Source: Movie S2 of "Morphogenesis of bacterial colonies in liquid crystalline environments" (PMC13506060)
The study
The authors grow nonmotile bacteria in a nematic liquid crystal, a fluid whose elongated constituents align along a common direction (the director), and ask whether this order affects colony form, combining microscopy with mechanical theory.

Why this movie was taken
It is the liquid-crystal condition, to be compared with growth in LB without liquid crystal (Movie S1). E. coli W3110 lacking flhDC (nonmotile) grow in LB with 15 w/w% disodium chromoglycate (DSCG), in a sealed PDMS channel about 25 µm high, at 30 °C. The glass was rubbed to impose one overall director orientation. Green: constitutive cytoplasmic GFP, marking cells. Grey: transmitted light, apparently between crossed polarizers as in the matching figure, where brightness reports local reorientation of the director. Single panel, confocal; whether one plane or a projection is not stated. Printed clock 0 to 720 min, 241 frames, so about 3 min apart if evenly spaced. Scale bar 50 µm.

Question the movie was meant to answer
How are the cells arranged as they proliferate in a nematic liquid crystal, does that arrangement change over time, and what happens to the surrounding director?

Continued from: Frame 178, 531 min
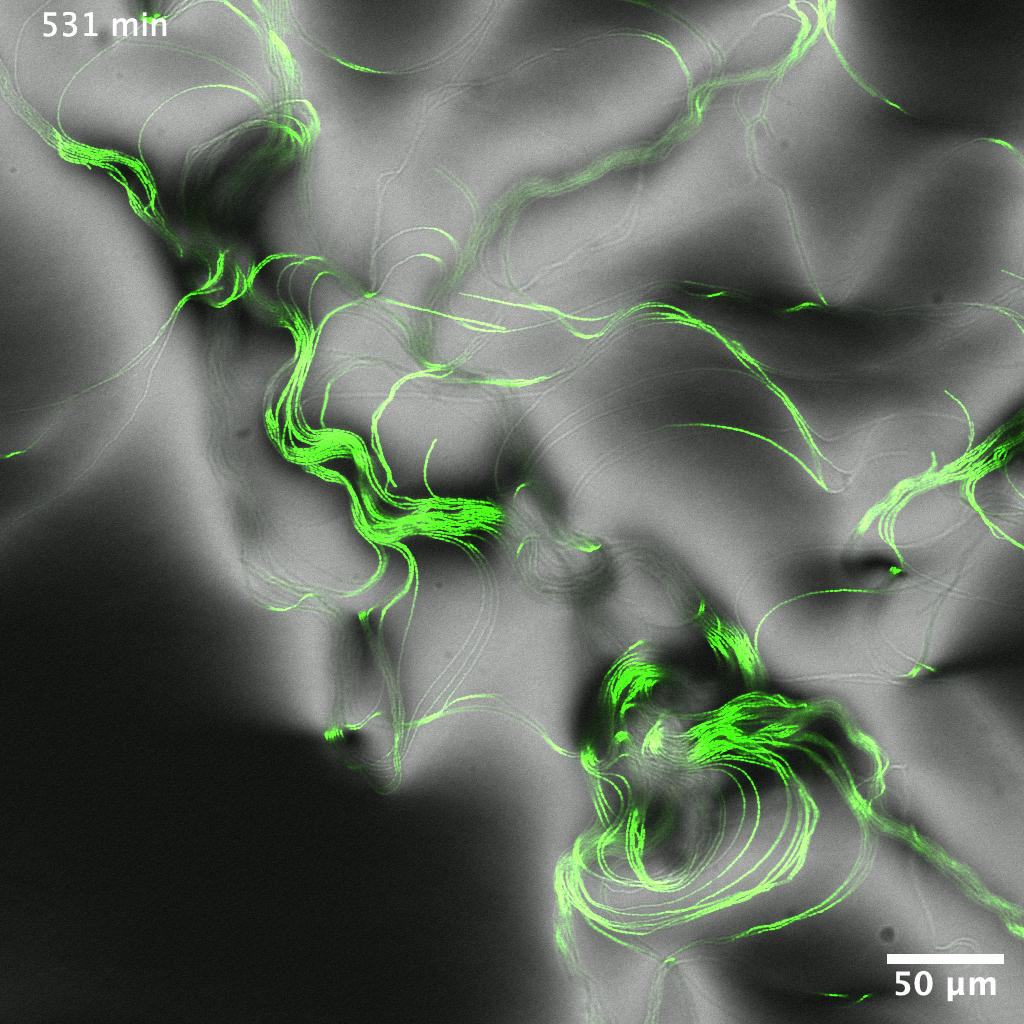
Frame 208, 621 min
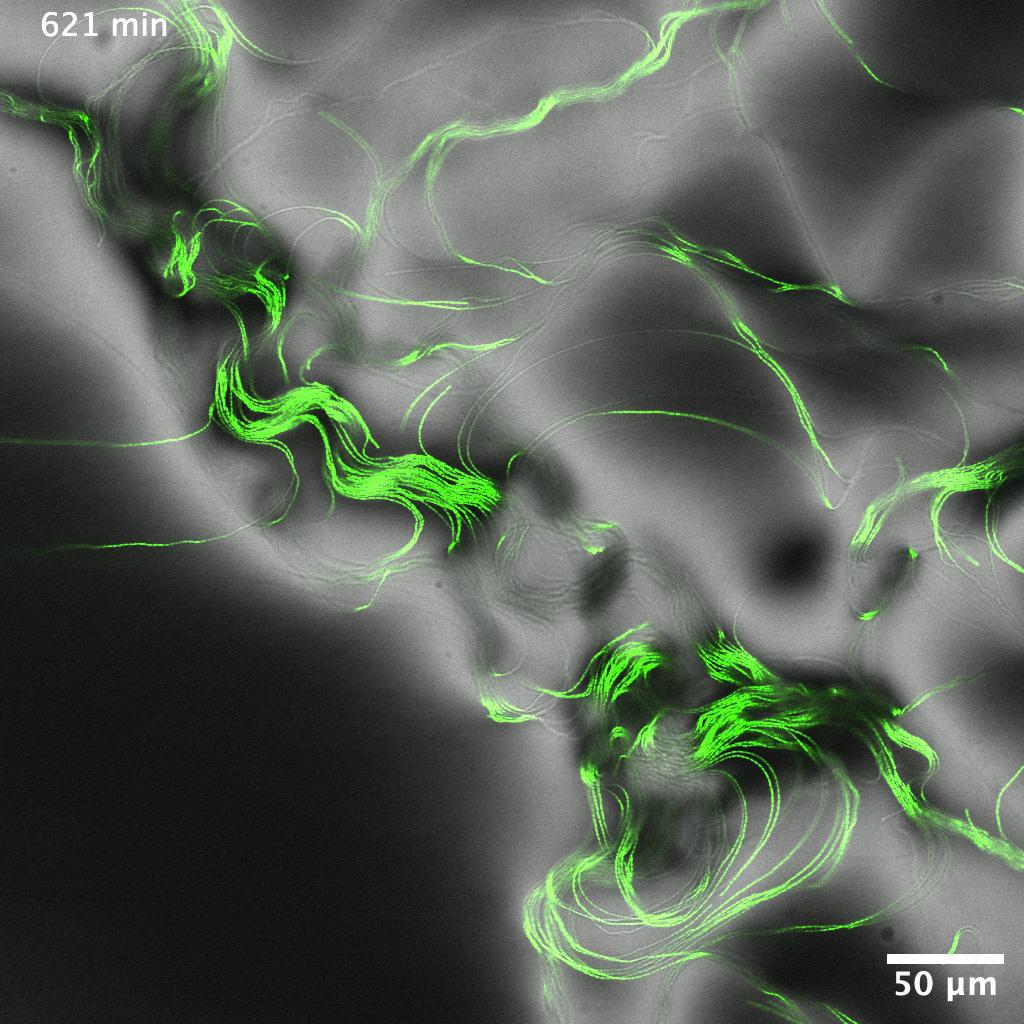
Growth has apparently slowed, and the network is settling into a nearly fixed shape. Up to about 576 min the cells still pushed the cables outward, and the nested hook widened from about 115 to 140 µm. From 591 to 621 min the folds barely changed, although unchecked growth at the earlier rate would have added more than half again to the contour. Nutrient or oxygen depletion in the sealed channel is probable, but growth outside the focal plane or mechanical jamming could contribute.

The nematic still orders sparse strands. Between 531 and 576 min a strand reaching obliquely into cell-free medium swung into a straight line, probably along the rubbed director. Between 531 and 561 min the loose loops below the main cable withdrew toward the knot and hook, as the strands linking them to the hook shortened or parted, and the bright nematic they had occupied turned dark, most steeply at 540–555 min. The director there probably relaxed to its imposed orientation, so the distortion is elastic and needs cells to hold it. The thick cables stay buckled, too stiff or too entangled to realign.

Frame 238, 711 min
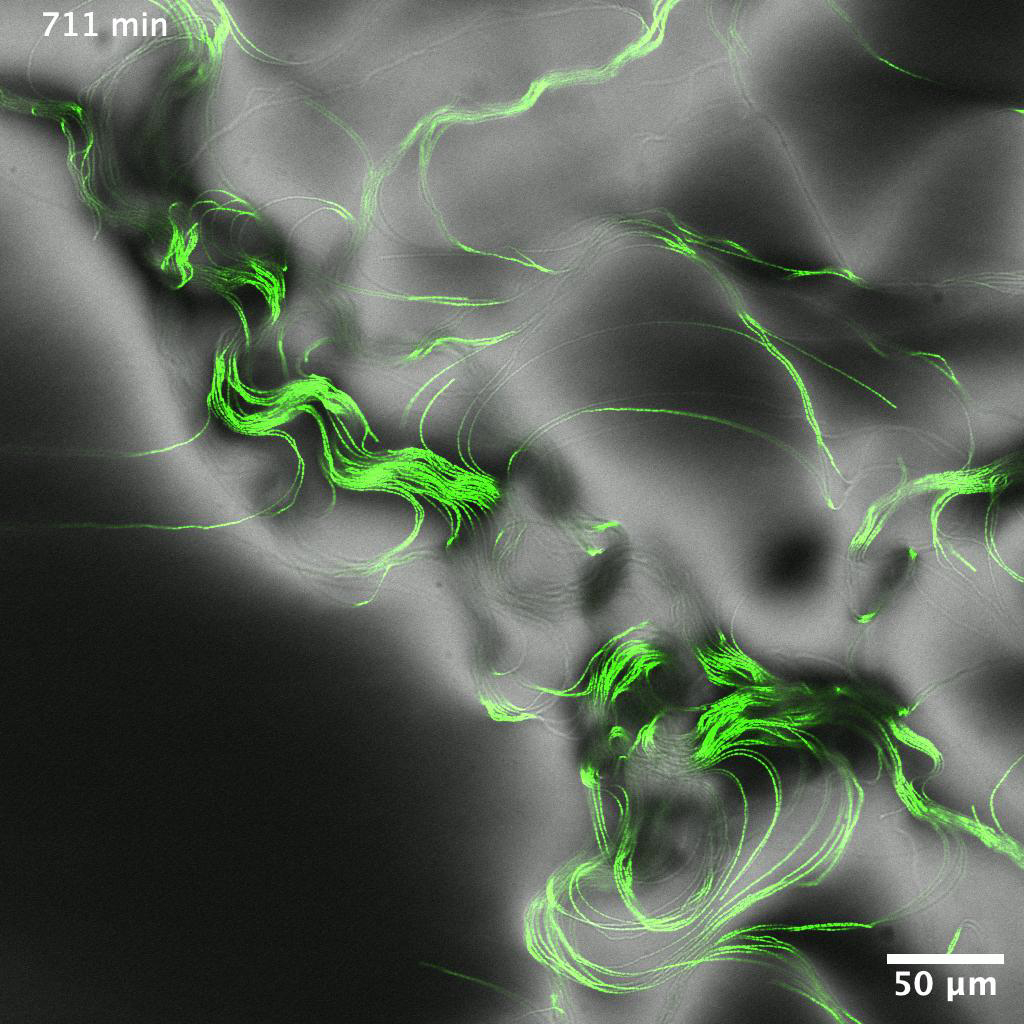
Growth has nearly stopped, and the network now holds its folded shape. The S-bends of the main cable and the loops of the hook keep their shape from 621 to 711 min, whereas two doublings at the early rate would have quadrupled the contour. Such a uniform halt favours nutrient or oxygen depletion, although jamming could add to it. Retained GFP argues against widespread lysis but does not show that cells are still metabolically active.

The cables do not straighten once the push has faded, so entanglement, adhesion or bent cell chains probably lock them in. The bright and dark nematic also stays put, showing that the director distortion does not need ongoing growth, only cells holding it against the rubbed glass.

Thin strands still adjust: the hook's lower edge crept outward about 5 µm, strands beside it gathered into a denser bundle, and one reaching into cell-free medium swung by about 12 µm. New GFP strands there and beyond the network could be residual growth or drift into focus.

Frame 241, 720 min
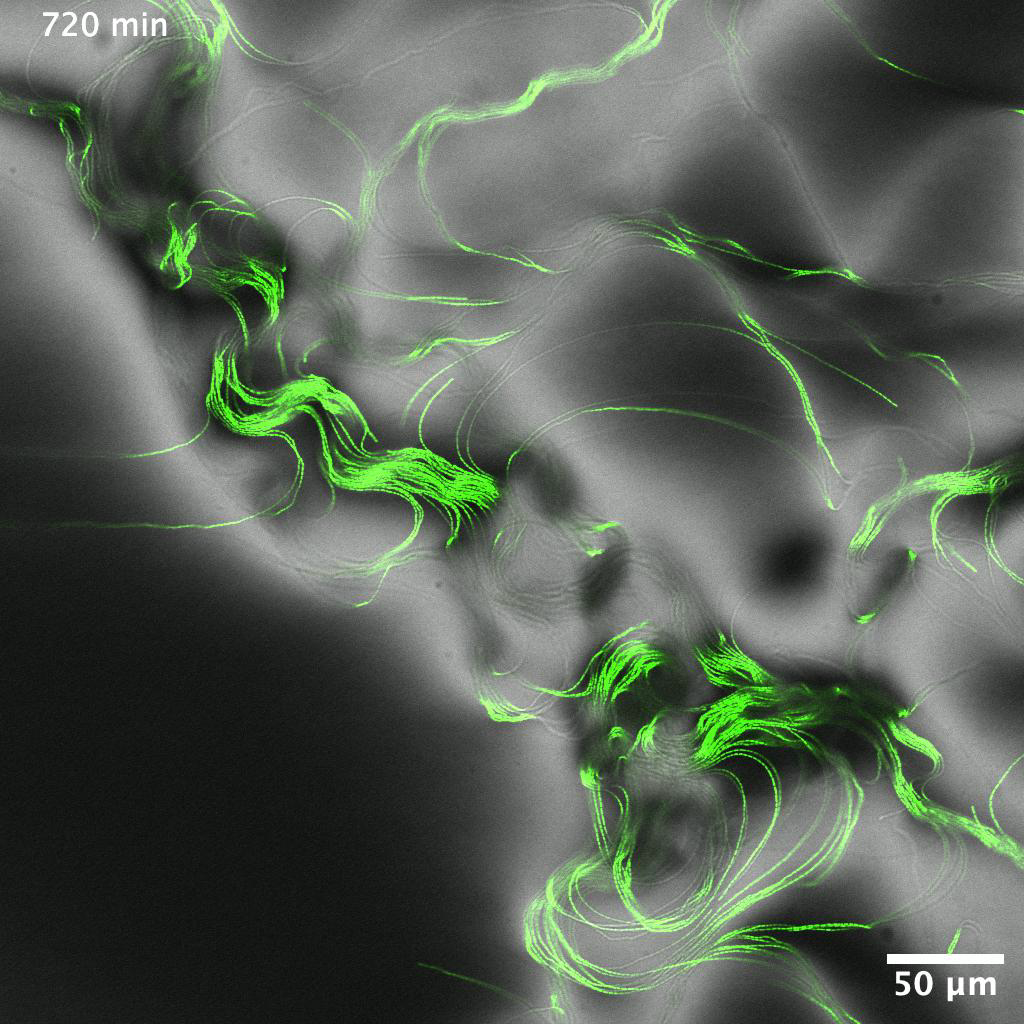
The network stays arrested: the cables, hook and free strand ends keep their shapes and positions to within a micrometre or two. Growth at the early rate would have added about 15% to the contour in nine minutes, or roughly 15 µm per 100 µm of strand, and no such lengthening or new fold appears. The colony has therefore stopped or nearly stopped growing, although this interval alone cannot separate nutrient or oxygen depletion from jamming. GFP is retained, so cells remain largely intact.

The bright and dark nematic is equally unchanged, so cells and director appear to be in near mechanical balance. The bent cables probably hold the distortion, while the dark, mostly cell-free region keeps its rubbed alignment. Nematic order thus accompanied growth first as a straight file; growth then buckled that file, and its strands bundled into curved cables that now appear to reorient the nematic around them.

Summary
Nonmotile *E. coli* stay end to end after division, probably because nematic elasticity, DSCG crowding or both resist tilting. A founding chain about 13 µm long (0 min) grew as a single file along the director, doubling every 40–45 min to about 55 µm at 90 min and 160 µm at 150 min. Its leading end then stalled at a pre-existing distortion, and the chain buckled, first behind that end (153–156 min) and then farther back (165–180 min). By 270 min, long arms ran nearly across the director inside bright, reoriented nematic. Overloaded strands also parted (213–216, 246–249 and 273–276 min); freed pieces in the first two breaks swung back along the director. Strands that met packed side by side into cables (from about 303 min), including strands of two chains at 312 min, probably through depletion attraction or shared distortion. The cables then buckled as units (405–441 min), probably snapped and overlapped (423–450 min), and merged into a branched network (450–531 min). Growth slowed after about 576 min, and folds and director pattern stayed nearly fixed to 720 min, probably because nutrients or oxygen ran low.

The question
The movie answers the arrangement part clearly. Cells form a single file along the director (0–150 min), which buckles (153–180 min), folds deeply and breaks (213–276 min), then becomes curved cables and a network (303–720 min). It answers the director part only partly. Bright nematic appears with the buckles by 156–162 min, spreads with the folds, and darkens within minutes where a fold springs back (246–249 min) or loops withdraw (531–561 min), while the cell-free region stays dark, so cells distort the director locally and elastically. Crossed-polarizer brightness does not give its angle or twist, and dark zones beside cables could include scattering. In Movie S1, without DSCG, daughters separate and form a compact, disordered cluster instead of chains. In Movie S3, flushing DSCG out makes chains turn zigzag (about 190–230 min after the pump starts) and break into separate cells by about 350 min, whereas in Movie S4 constant DSCG keeps chains and cables to 509 min. So DSCG holds the chains together, and incomplete division alone does not. These movies do not separate nematic order from depletion by DSCG aggregates.

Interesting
1. The leading end reached a pre-existing distortion at about 150 min and stayed within about 5 µm of that place until at least 327 min, and the first folds formed just behind it. A defect or sticky spot may stop one end and so choose where growth buckles. The stall is clear; its cause is not, and this is one chain. Many founders could be tracked at measured distances from mapped or patterned defects.

2. Bent cables kept their shape for about 100 min after growth nearly stopped, although single strands that broke earlier had realigned within 3 min. Bundling may lock in form through entanglement, adhesion or permanently bent cells. The persistence is clear; its cause is not, though the break-up of chains in Movie S3 argues against strong adhesion. Growth could be halted early with antibiotic, or DSCG diluted after arrest, to see whether cables straighten or separate.

3. At 270 min GFP was bright at fold tips, while many arms showed mainly in transmitted light, suggesting that folds cross several heights and buckle in three dimensions. Confidence is moderate; uneven GFP or optical effects of the nematic could contribute. Z-stacks with a second cell label, in channels of different heights, would test this.

